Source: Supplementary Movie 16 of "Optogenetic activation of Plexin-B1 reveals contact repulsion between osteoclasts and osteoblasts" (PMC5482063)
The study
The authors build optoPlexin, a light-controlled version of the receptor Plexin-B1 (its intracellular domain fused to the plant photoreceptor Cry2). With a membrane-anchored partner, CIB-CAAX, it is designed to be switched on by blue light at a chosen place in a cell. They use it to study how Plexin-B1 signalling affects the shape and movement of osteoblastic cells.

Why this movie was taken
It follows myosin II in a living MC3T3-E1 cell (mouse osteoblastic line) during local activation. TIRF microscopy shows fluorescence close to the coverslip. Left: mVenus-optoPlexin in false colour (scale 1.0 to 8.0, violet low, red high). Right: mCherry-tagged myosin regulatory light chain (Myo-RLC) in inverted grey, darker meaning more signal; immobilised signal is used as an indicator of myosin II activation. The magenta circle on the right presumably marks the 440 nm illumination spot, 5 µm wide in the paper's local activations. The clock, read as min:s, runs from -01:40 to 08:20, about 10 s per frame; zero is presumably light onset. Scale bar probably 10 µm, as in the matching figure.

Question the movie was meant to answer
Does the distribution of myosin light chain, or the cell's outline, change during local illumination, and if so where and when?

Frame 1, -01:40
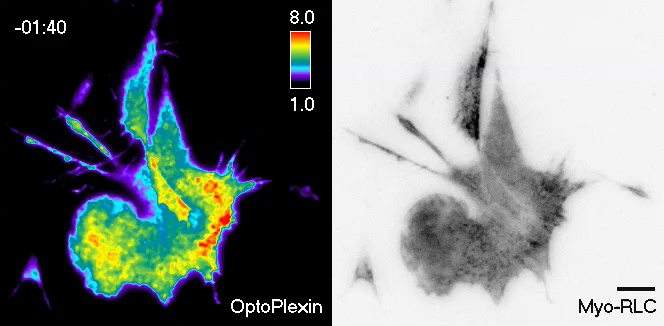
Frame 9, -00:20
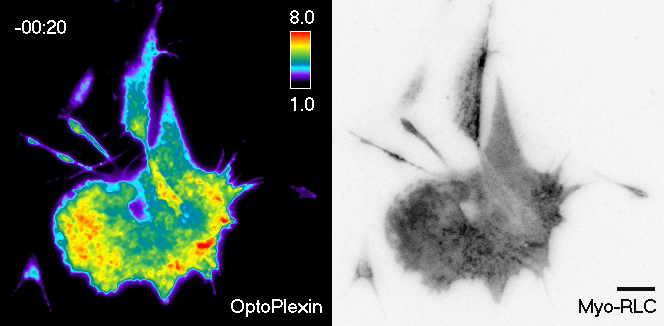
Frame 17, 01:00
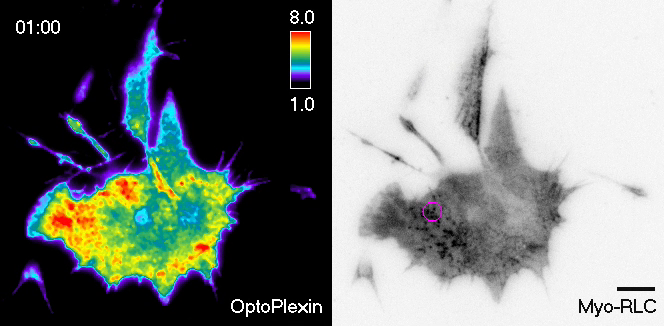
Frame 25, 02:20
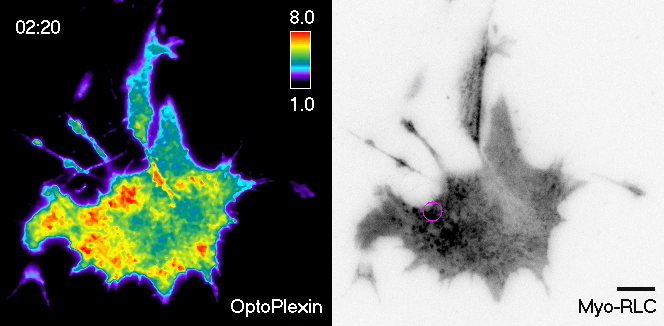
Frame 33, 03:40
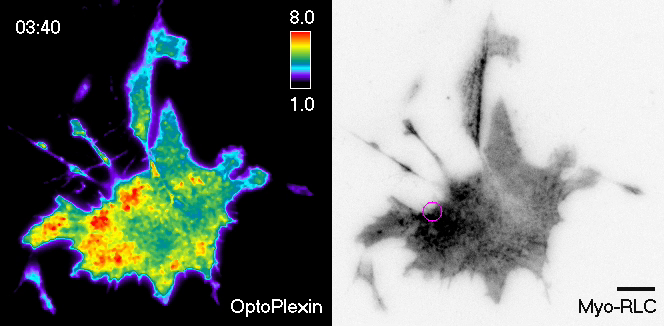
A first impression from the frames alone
The new front emerges from the margin that was richest in myosin and optoPlexin at baseline, after both signals have declined there. Frames: at -01:40 the spiky margin has the strongest optoPlexin in the cell and dense, speckled Myo-RLC. OptoPlexin there starts falling before light while it rises in the lobe, and Myo-RLC has clearly faded by about 01:00. Around 02:10 the spikes start to fill out into Myo-RLC-poor fans. Established: Rho-ROCK-myosin activity commonly suppresses Rac-driven protrusion. Inference: contractile release at this margin, perhaps through competition with the lobe for a limited pool of optoPlexin, RhoGEF or myosin, may permit the new front. Polarity reversal would then need loss of the old rear as well as contraction of the old front. Part of the fading began before light, so light may only have tipped a seesaw that was already moving.

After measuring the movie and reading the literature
New cell front sprouts beside a myosin-rich margin
In one light-stimulated bone-type cell, a new front grows from a spiky margin that began rich in myosin, but the small myosin loss there beforehand is no larger than in many places that did not sprout.

The decisive tests cannot be run here: there is no volume marker, no perturbation of this margin, and only one cell with myosin imaged. The one test that could be run, comparing the future front with the rest of the cell, came out against a special role for myosin loss. Before outgrowth, myosin at the site falls 6% and its bright spots 11%, but 7 and 6 of 25 distant tiles fall at least as much.

The starting picture is largely right. The spiky right-hand margin begins among the richest areas in both signals, with 3 of 49 tiles richer in each, and fans fill from it at about 02:10. It is not the single richest: the lobe to be illuminated has comparable myosin, and the optoPlexin maximum adjoins rather than marks the first fan.

The proposed sequence is weaker. OptoPlexin at the site falls about 8% per minute before light, then stays level until outgrowth, the opposite of competition with the lit lobe. Myosin is flat before light, dips and partly recovers, and loses roughly 70% of what it will lose after the fan appears. A flank with greater myosin loss does not sprout first. In fairness, the site's falls do exceed the tile medians, so modest local loosening is not excluded. The measure clearly sees myosin climb in the lit lobe.

Other cells do not help the optoPlexin part: 0 of 3 movies show more than a few per cent fall at the future front between light and growth, and signal then rises or holds. Myosin is absent from all five movies opened.

The simplest account is that the front used structures already present, spikes and a retraction fibre here, a small lobe or tip in two other movies, and the thin new lamella is myosin-poor. That cause is inferred, not tested. Because the shift in optoPlexin began before light, a polarity change already in progress may also contribute.

The paper reports low myosin in new protrusions across 12 cells and shows this cell at 0 and 8 minutes, without a time course at the future front. Protrusion follows retraction in 11 cells and its angles spread widely in 14. The nearest opened paper shows that a myosin-rich neutrophil rear resists becoming a front, with myosin relocalisation lagging Cdc42. What is left as new is one cell's starting position. The interpretation is unsupported and interest is low.

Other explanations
A) Release of contractility at the old rear permits the front: about 15-20%. For: bright myosin spots at the site fall 10.6% before onset, flank loses more. Against: 7 of 25 (mean) and 6 of 25 (bright spots) distant tiles fall as much; the flank losing most does not sprout first. Needs myosin normalised to a volume marker, edge velocity in many cells, and activation at this margin: none can be run here.
B) Competition for a limited optoPlexin pool: about 5%. For: seesaw look before light. Against: decline stops at light; 0 of 3 other movies show it. GEF or myosin limitation is untested.
C) Spontaneous polarity change already under way: about 20%, may overlap. For: before light optoPlexin rises in the lobe (4.5 to 5.5) and falls on the right. Against: myosin at the site is flat then; distal protrusion after light is reported in 11 cells. No unlit recording of this cell exists.
D) Field drift, bleaching or TIRF contact explains the pre-onset myosin dip: about 50% for that dip alone. For: a check tile comparison. Against: bottom and centre hold steady, so bleaching is not uniform.

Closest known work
PMC8595366 (opened, passages), nearest: HL60 neutrophils with receptor activation at the rear. Same: a myosin-rich rear must be overcome to become a front; ROCK inhibition eases it. Differs: stimulus site and cell type; myosin relocalisation LAGS Cdc42, which argues against myosin loss as first event.
PMC5482063 (source, opened): same cell, low myoRLC in new protrusions; does not ask what the site held beforehand.
PMC5863766 (opened, passages): Dictyostelium in repellent; myosin gathers where the rear forms, front actin later.
PMC8942371 (opened, passages): HT1080 edges; high RhoA-GTP precedes retraction and raised Rac1-GTP precedes protrusion; myosin not analysed.
PMC12113259 (abstract only): basal GEF concentration predicts protrusion or retraction.
Left as new: only that, in one osteoblastic cell, the new front began beside a margin among the richest in myosin and optoPlexin.

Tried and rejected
Whole-rim sectors suggested 13-22% myosin loss, but their internal spread also changed, suggesting edge movement; interior boxes give 4-6%. 'Richest margin predicts the front' narrowed to 'among the richest' (3 of 49 tiles richer). 'Decline marks the future front' rejected on tile ranks. Bright-spot loss as a distinctive precursor rejected on the same test. Limited optoPlexin pool rejected on timing and 0 of 3 movies. Uniform bleaching rejected: bottom and centre hold. The upper strip's own fan grows from about 01:30-02:00; whether the strip belongs to the same cell is unclear, so it is not used as proof. Tiles are neighbours within one cell, so ranks are descriptive, not a significance test. Baseline myosin against later change in distant tiles: r = -0.29, weak.

